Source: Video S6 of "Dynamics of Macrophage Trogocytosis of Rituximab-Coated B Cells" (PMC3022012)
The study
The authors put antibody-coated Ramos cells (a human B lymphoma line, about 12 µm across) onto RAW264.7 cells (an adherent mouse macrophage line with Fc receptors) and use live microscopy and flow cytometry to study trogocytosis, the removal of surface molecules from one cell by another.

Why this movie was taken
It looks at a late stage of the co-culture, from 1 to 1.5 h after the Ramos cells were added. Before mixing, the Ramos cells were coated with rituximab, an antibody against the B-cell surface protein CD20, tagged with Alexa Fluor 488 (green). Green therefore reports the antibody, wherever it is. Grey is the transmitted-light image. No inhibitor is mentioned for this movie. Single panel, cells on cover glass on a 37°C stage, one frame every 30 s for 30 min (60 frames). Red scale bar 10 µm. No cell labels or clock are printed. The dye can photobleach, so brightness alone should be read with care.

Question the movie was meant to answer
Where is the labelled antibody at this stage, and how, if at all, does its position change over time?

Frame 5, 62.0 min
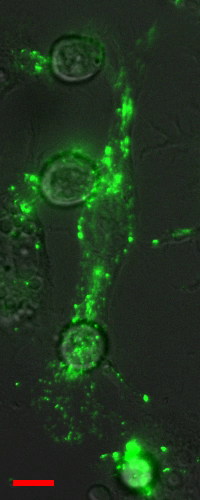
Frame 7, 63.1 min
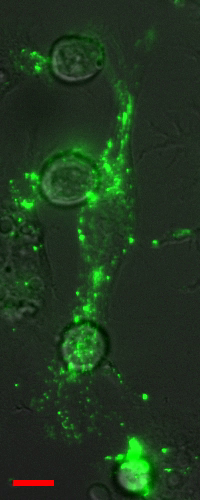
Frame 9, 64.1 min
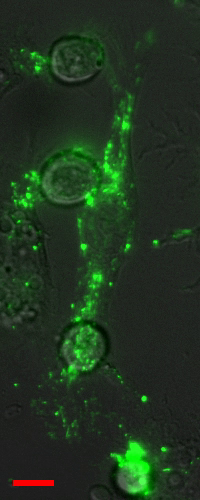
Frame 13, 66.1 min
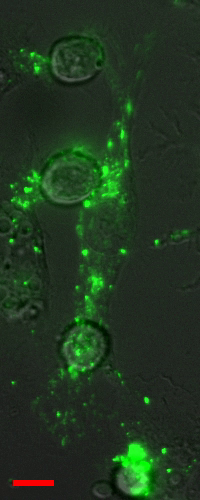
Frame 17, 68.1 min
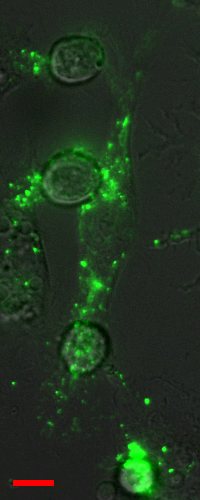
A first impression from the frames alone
Margin label repeatedly smears and re-beads, sending successive packets from the B-cell corner. Seen: the same stretch of margin is beaded at about 62-63 min, smeared at 64-66, beaded at 66.6, smeared at about 68, spotted at 69-72, smeared at 73-74, and shows three spaced spots at 75.3 before these move on. Later spots follow the first toward the lower cluster. The smaller half of the corner body fades just before a new patch appears farther along, so it may feed the train. Inference: a labelled membrane fold or tubule may be refilled at the contact and pearl into packets in episodes. The notes treat these as separate events, not as a repeating one.

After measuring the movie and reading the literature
Antibody spots file along a macrophage's edge
In one macrophage, about four spots of antibody taken from B cells moved one after another along its edge, but only one of the four could be traced to the B-cell contact, and a repeating smear-and-bead cycle was not shown.

The decisive tests cannot be run on this file: at one frame every 30 s, without z-stack, photoactivation or membrane marker, where each spot came from and what carries it stay untested. The periodicity test failed its positive control, so a repeating cycle is neither shown nor excluded.

What is seen is a train of spots on one margin of one macrophage. The first travels about 13 µm in eleven minutes toward the lower cluster and three weaker ones follow. Low-contrast frames do alternate with beaded ones, in three episodes. The transmitted-light focus is flat, but one neighbouring region loses sharpness and total green dips near frames 17-19, so a partial focus change may contribute there.

The reader proposed that a fold at the B-cell corner refills and pearls. Of four spots, one fits a corner origin. The first is already past the corner at the start; the second most simply splits from the first; the third appears while the corner piece is growing. The fourth, at frames 25-29, brightens as the corner piece fades, with nearly constant summed signal, though a patch already lay there and I chose this event after looking. The same exchange is not seen across the movie, and corner signal does not predict later downstream signal beyond shuffled data.

The smear itself is ambiguous. At frames 16-18 most signal leaves the stretch and then returns, which suggests spots moving away or out of focus, not spreading. But the floor of the faint line rises slightly at three of three low-contrast onsets, and its median doubles at frames 26-27. Similar swings occur at frames 5-7, so I treat this as weak evidence for the reader. My earlier statement that the line only fades was too strong.

I favour ordinary movement of separate antibody compartments with pauses and splitting, at 0.65. One spot followed on the opposite margin, away from the corner, also splits and apparently reverses. Bidirectional phagosome motion is known (abstracts). Intracellular position and microtubule transport are inferred; slow surface flow remains possible.

No equivalent train was noticed in sampled frames of five other movies, none a proper match. The source paper already reports directed streaming in this movie, and Figure 4 shows one still. The nearest mechanism I opened, Rab10 tubules in RAW264 cells (PMC8203412), lacks antibody cargo, and no tubule is resolved here. Left as new is only the order of four spots and one unproven hand-over.

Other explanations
Not mutually exclusive. (1) Fold or tubule refilled at the corner and pearling repeatedly. For: D; thin line below the corner at f7-15; floor rise at 3 of 3 onsets; B's apparent splitting from A is bead-like. Against: 1 of 4 spots fits a corner origin; C opposes it; corner signal does not predict the train; flux not conserved at f16-18. 0.1. (2) A single detachment from the corner body (D). For: continuous positions, sum near constant. Against: patch already at y 229-231; no such exchange elsewhere. 0.4, compatible with the best explanation. (3) Local height or partial focus change. For: flux loss and return at f16-19, simultaneous right-margin dimming, total-green dip, mid-left sharpness drop. Against: spot A stays bright, transmitted-light focus flat. 0.4 as contributor, 0.1 as sole cause. (4) Surface label carried by cortical flow or cell retraction. For: A's slow speed, cluster and both margins drift the same way. Against: C pauses and the right spot appears to reverse. Untested for surface label in this movie. 0.2. (5) Compression or flicker alone: spots persist over many frames, 0.03.

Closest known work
Nearest opened: PMC3022012 itself (passages): same movie, directed streaming already stated. Left as new: only the order of 4 spots and one unproven hand-over. Nearest for the mechanism: PMC8203412 (passages): Rab10 tubules extend from peripheral premacropinosomes in RAW264 cells toward the perinuclear region along microtubules while the body shrinks; differs in optogenetic Rac1, no antibody cargo; no tubule is resolved here. PMC13253326 (passages): pinched submicron vesicles then move in macrophage cytoplasm; different cargo, no margin train. PMC12716991 (passages): punctate antibody-positive bites in RAW cells. Abstracts only: PMC11130734, PMC5954897 (bidirectional phagosome motion), PMC8325962 (tubules on macropinosomes). PMC4975628 could not be opened.

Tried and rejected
Autocorrelation and spectral tests of beadedness: no significant recurrence, but the injected cycle was not significant either (p = 0.076), so the null does not count as evidence of absence. Lagged correlations: positive peaks all below the shuffled level; negative side untested. Hand-over across all frames: no anticorrelation. Automatic tracking of spot A jumped to spot B by f9, so its path is from kymograph and peak list. Flux below y 250 is unusable because the lower cluster contaminates local background. Whole-region high-pass flux in a check is dominated by clipping and was not used. Not run: fast imaging, z-stacks, photoactivation, surface-antibody staining (impossible on this file).

